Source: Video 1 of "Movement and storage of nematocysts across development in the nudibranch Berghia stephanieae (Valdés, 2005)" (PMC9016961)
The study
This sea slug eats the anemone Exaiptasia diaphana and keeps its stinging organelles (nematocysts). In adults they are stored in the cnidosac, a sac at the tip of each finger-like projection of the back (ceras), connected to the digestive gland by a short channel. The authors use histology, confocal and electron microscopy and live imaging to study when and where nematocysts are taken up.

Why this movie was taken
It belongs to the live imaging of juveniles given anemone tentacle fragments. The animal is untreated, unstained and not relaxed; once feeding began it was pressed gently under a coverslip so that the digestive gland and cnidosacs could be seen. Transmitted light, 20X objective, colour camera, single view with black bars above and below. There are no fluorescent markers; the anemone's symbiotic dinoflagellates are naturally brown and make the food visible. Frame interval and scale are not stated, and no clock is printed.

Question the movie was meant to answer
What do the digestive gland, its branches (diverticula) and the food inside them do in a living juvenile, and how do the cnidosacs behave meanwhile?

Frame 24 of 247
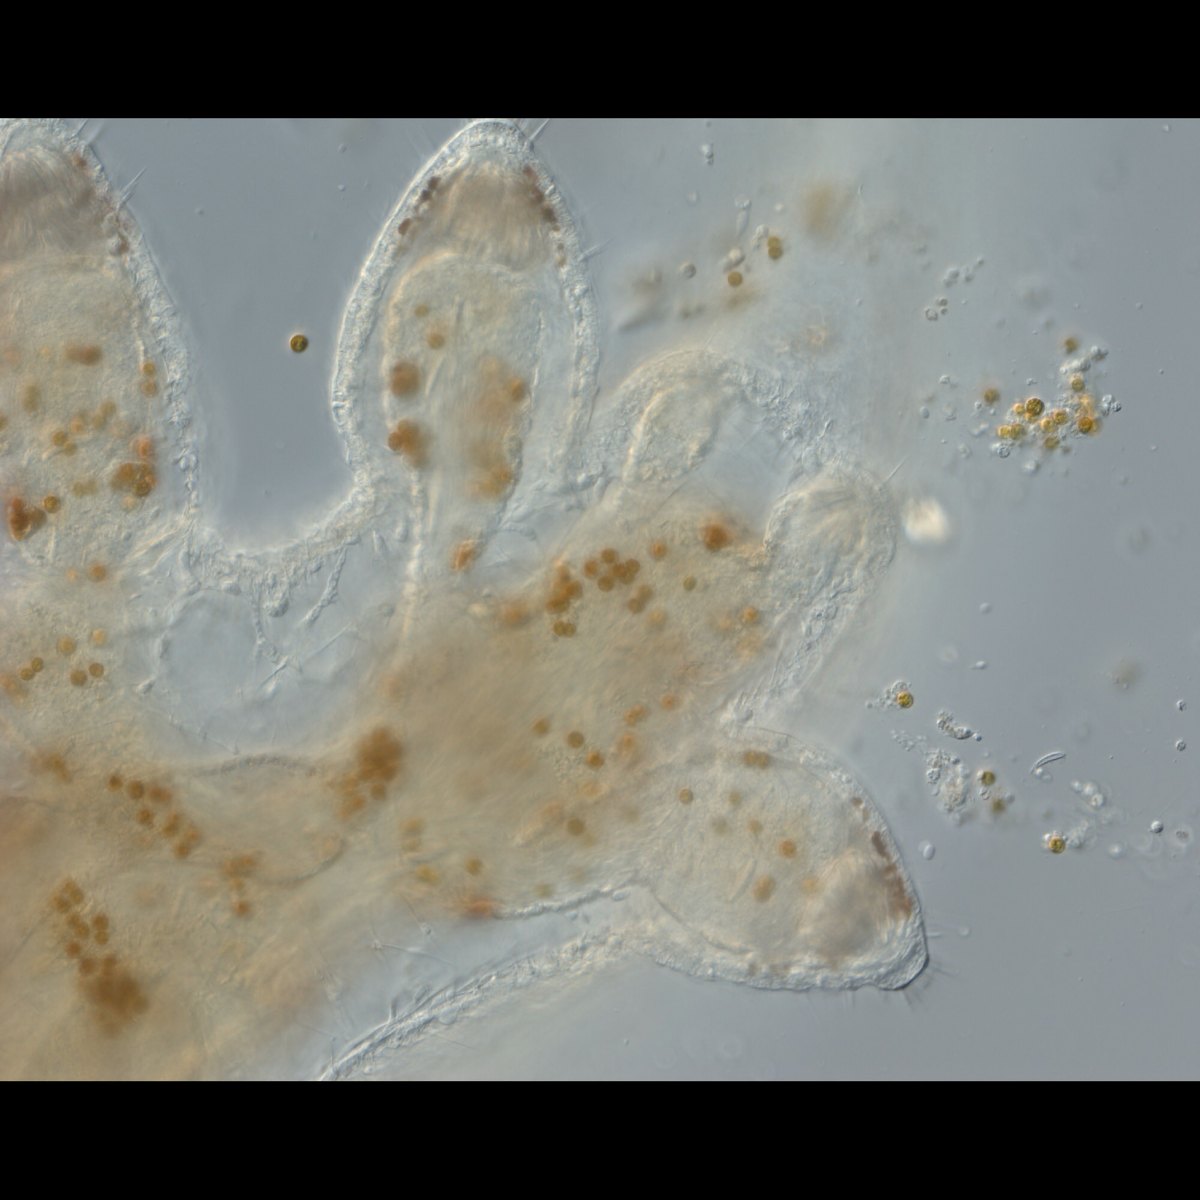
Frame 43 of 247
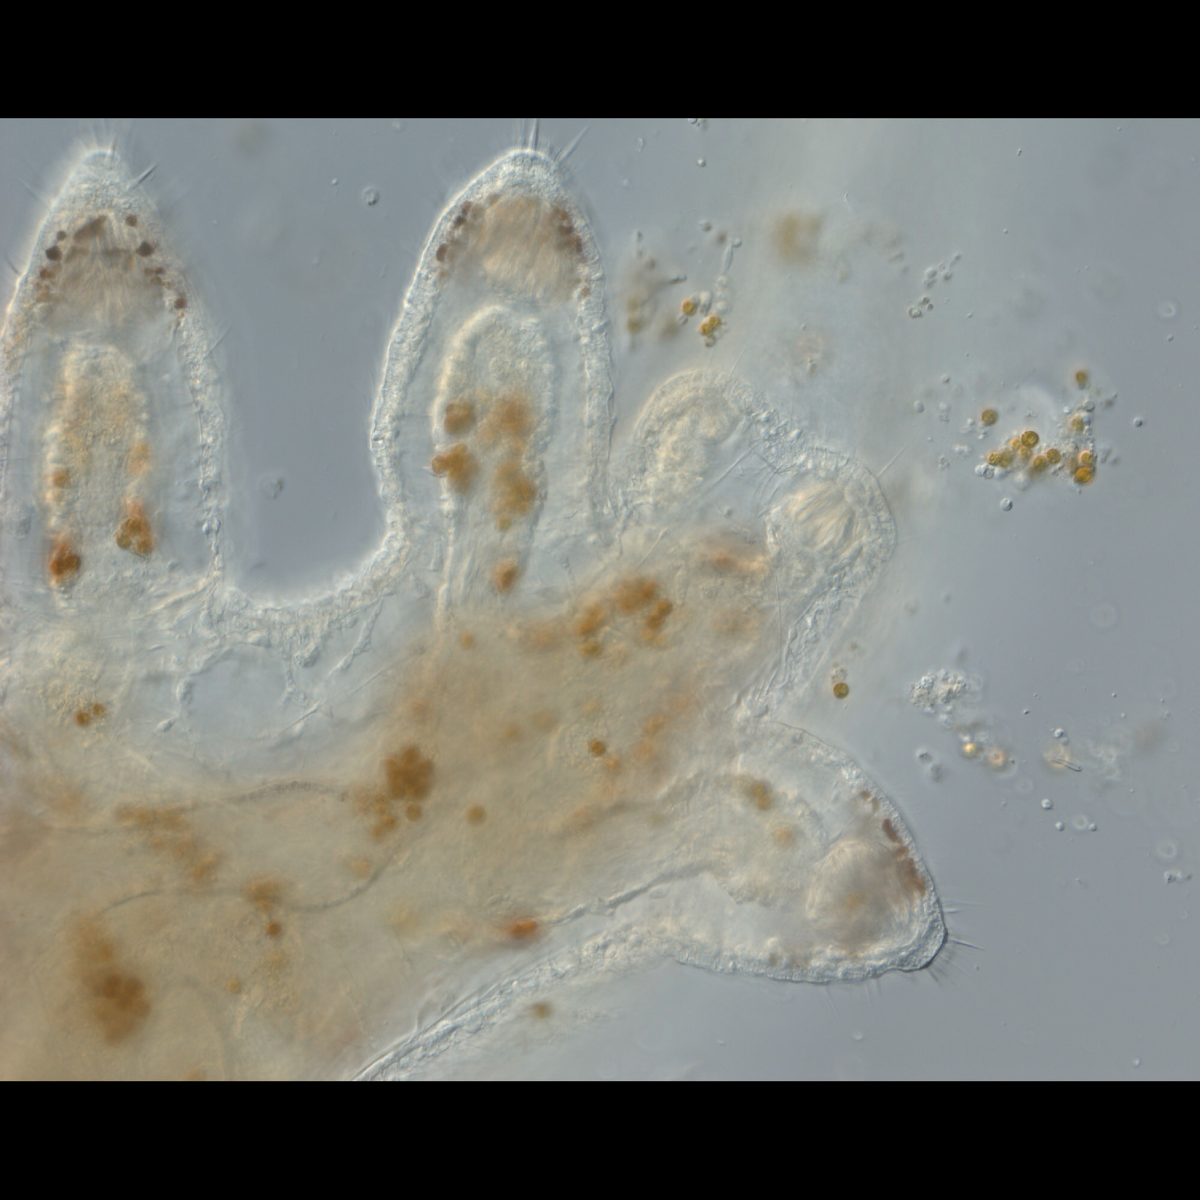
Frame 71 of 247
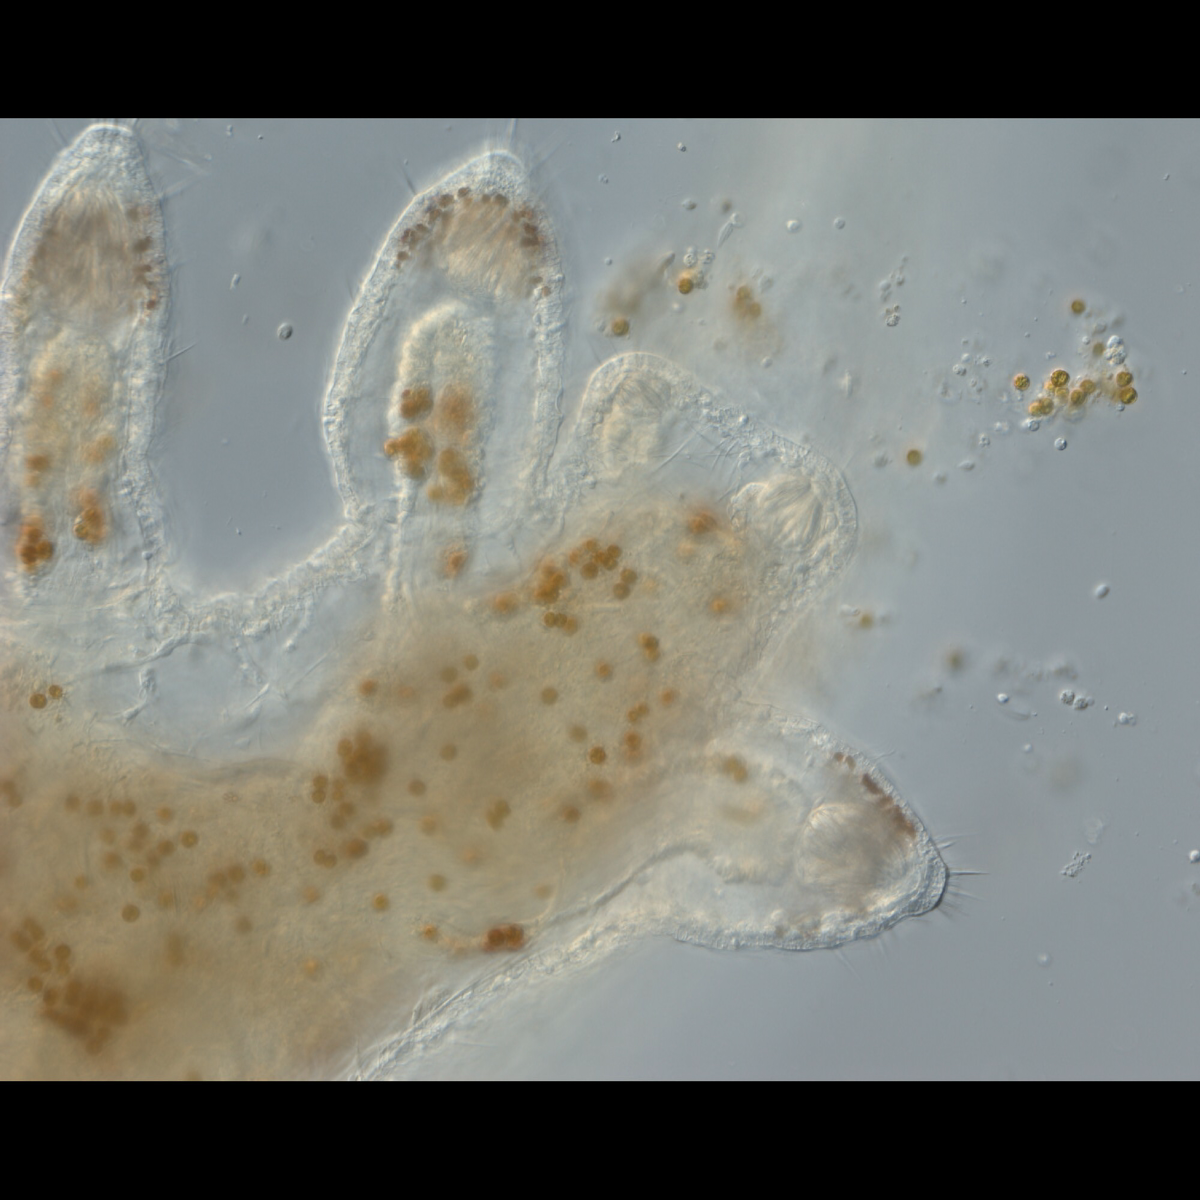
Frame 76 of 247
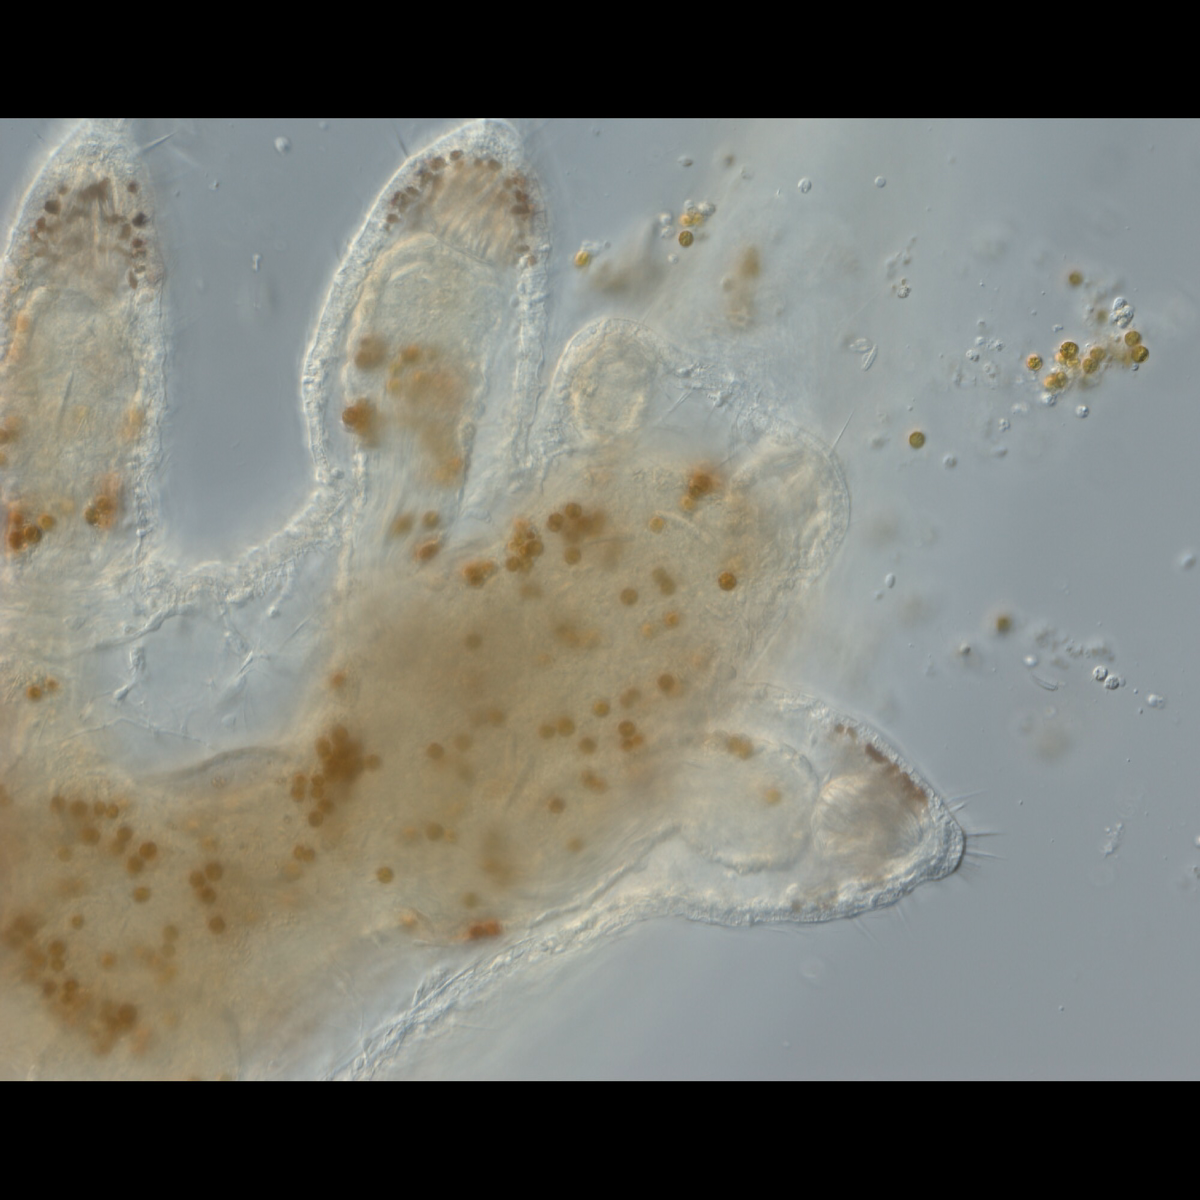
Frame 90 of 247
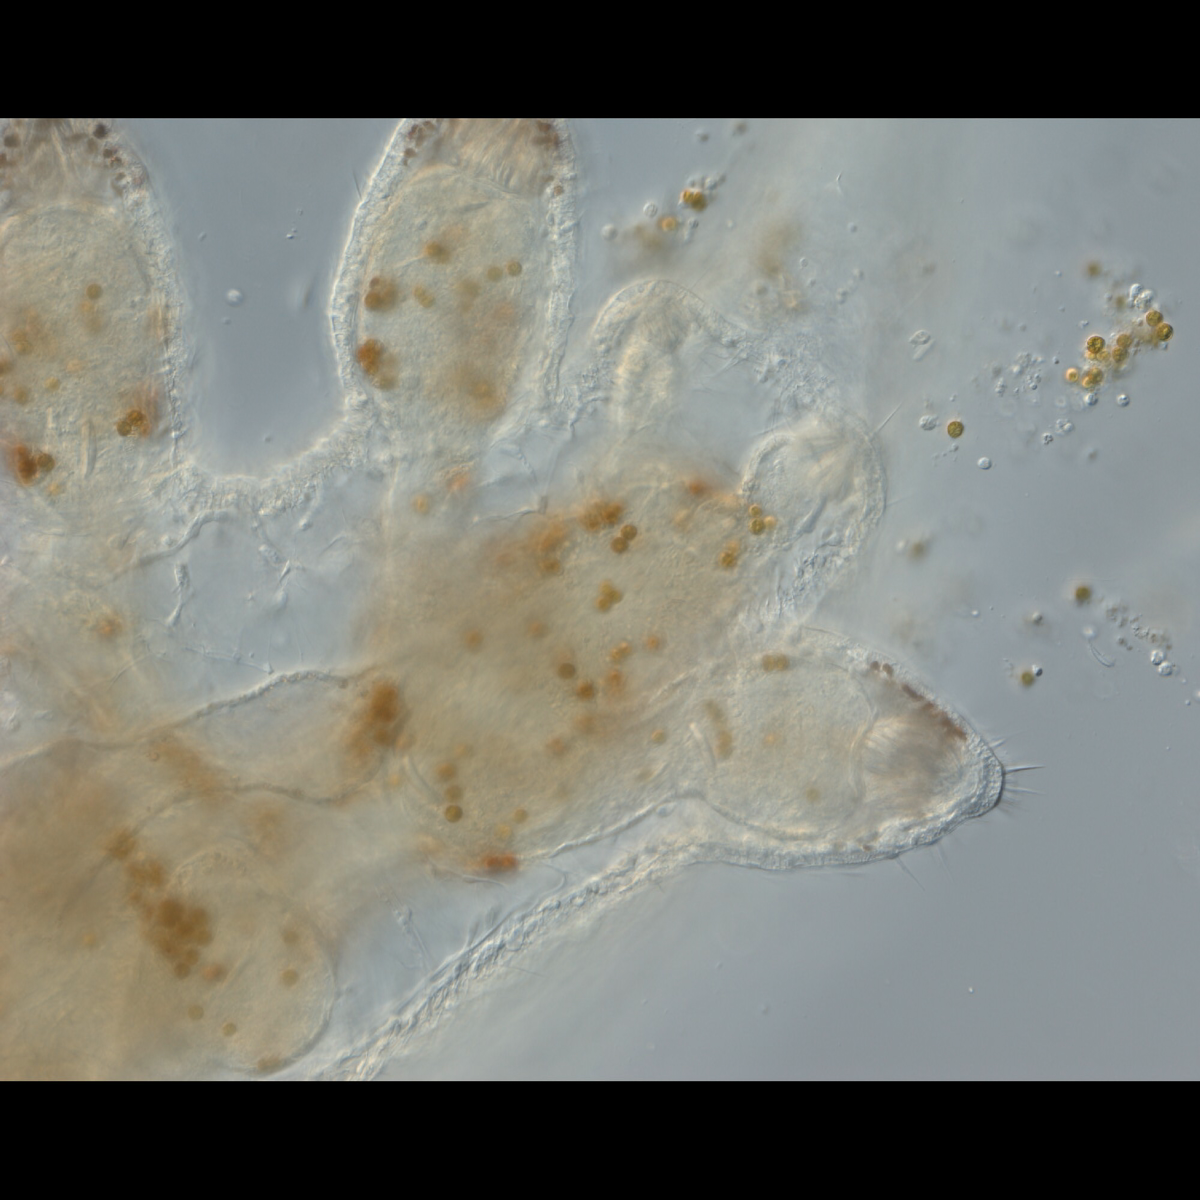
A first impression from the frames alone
A whole dinoflagellate apparently visits a mature cnidosac and leaves again. Seen: one dinoflagellate lies at the sac entrance, shifts inside the sac outline as the diverticulum pulls away, and stays there for most of about 40 frames with clear body cavity between sac and gut. It then slips to the sac base and is gone as the diverticulum retracts. Known: cnidosac cells engulf nematocysts. Inference: the channel passes non-nematocyst cargo both ways, so selection probably happens after entry, by engulfment inside the sac, with unwanted cells flushed out by gut suction. A cell lying above or below the sac could give the same picture.

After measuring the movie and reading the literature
Alga enters sea slug's sting sac, then leaves
One brown alga from the slug's meal appears to move from the gut into a sting-storage sac, stay about 7 to 8 seconds and slip out again, a kind of event the authors already show in another of their movies and use for the same conclusion.

What could not be tested comes first: one focal plane cannot prove that the cell was inside the sac, and nothing here marks engulfment. The count is one visit by one cell to one sac.

These slugs keep the stinging organelles of their prey in a sac at the tip of each ceras and do not keep the prey's algae. Are algae stopped at the door, or do they get in and are not taken up?

The picture described by the first reader is there. A brown, cell-sized spot appears at the border of sac and gut at about frame 20, moves inside the sac outline at frames 28-29, stays with slow drift, is at the base at 65-66 and gone at 67. Its colour peak is 0.087-0.139 inside, against at most 0.022 in neighbouring patches and 0.020 in the same area without the cell. Stills of Fig. 5 match frames 31 and 36, so a frame is 0.2 s and the stay about 7.6 s. A cell above or below the sac is less likely, because the gut tip pulls back twice while the spot stays deep in the sac outline. I put a true visit at 85%.

The mechanism is only partly supported. Two-way passage fits. Flushing by suction as the gut retracts does not follow: the gut retracts at frames 27-33, 38-45 and 67-70, and the cell enters with the first, stays through the second and leaves around the third. In Video 3 the timing is different: algae enter as the gut narrows and leave as it widens, and a second narrowing brings none in. Engulfment as the point of selection is inference.

Repeats: Video 3 has one such event with several algae, about 1.8 s in the sac. No second clear visit was found in two sacs of the main movie sampled every third or fourth frame, so frequency is unknown.

The finding is in the source paper. Fig. 7 and Video 3 show it more clearly, abstract and discussion draw the same conclusion, and Fig. 8 draws a dinoflagellate in the sac. Fig. 6 shows a nematocyst inside for about four seconds. All eight figures were opened; Figs 1-4 show no such event. Searches gave nothing closer; a 2018 histology paper reports zooxanthellae in the sac of another species without live traffic.

What is left is one longer stay, in one cell. A real but already published phenomenon, of low interest.

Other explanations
1. Cell in gut lumen or a gut fold above or below the sac: about 8%. For: single plane, blurred spot. Against: at frames 28-31 and 40-44 the diverticulum outline is pulled back while the spot stays deep in the sac outline.
2. Loose alga stuck outside the ceras: about 4%. For: free algae nearby. Against: they drift independently, while this one moves with the sac, starts at the gut border and leaves at a gut retraction.
3. Pigment or nematocyst bundle in the sac: about 2%. Against: same area at most 0.020 without the cell.
4. Tracking or splice artefact: about 1%. Against: no frame-difference jump at 28 or 67; spot seen by eye in raw frames.
5. Within the main reading: brief engulfment and release instead of a free cell in the lumen. Not excluded; the slow drift fits a free cell slightly better.

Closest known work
PMC9016961 (opened; source): same species, method, two-way passage and conclusion. Left over: one further event in another movie, with a longer stay (about 7.6 s against about 1.8 s in Video 3).
PMC6234619 (opened at search words): Bulbaeolidia alba has a ceras-tip sac with only occasional zooxanthellae; static histology, no obvious entrance or exit.
PMC12205514 (opened at search words): cnidophages take up only nematocysts; gene expression, no live traffic in the passages read.
PMC9670572 (opened at search words): cites the source; no dinoflagellates in the sac in the passages found.
PMC8388370 (opened; words cnidosac and diverticul not found).

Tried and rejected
Single-template registration failed after about frame 79; replaced by chained tracking. The brown-peak trace over 247 frames could not count later visits, because skin pigment enters its window after about frame 70. Montages by eye found no second visit, but a cell present for less than 3-4 frames or out of focus would be missed. A common rule for exit was sought and not found: exit falls at gut narrowing here and at gut widening in Video 3. Following the cell into the gut after frame 66 failed.

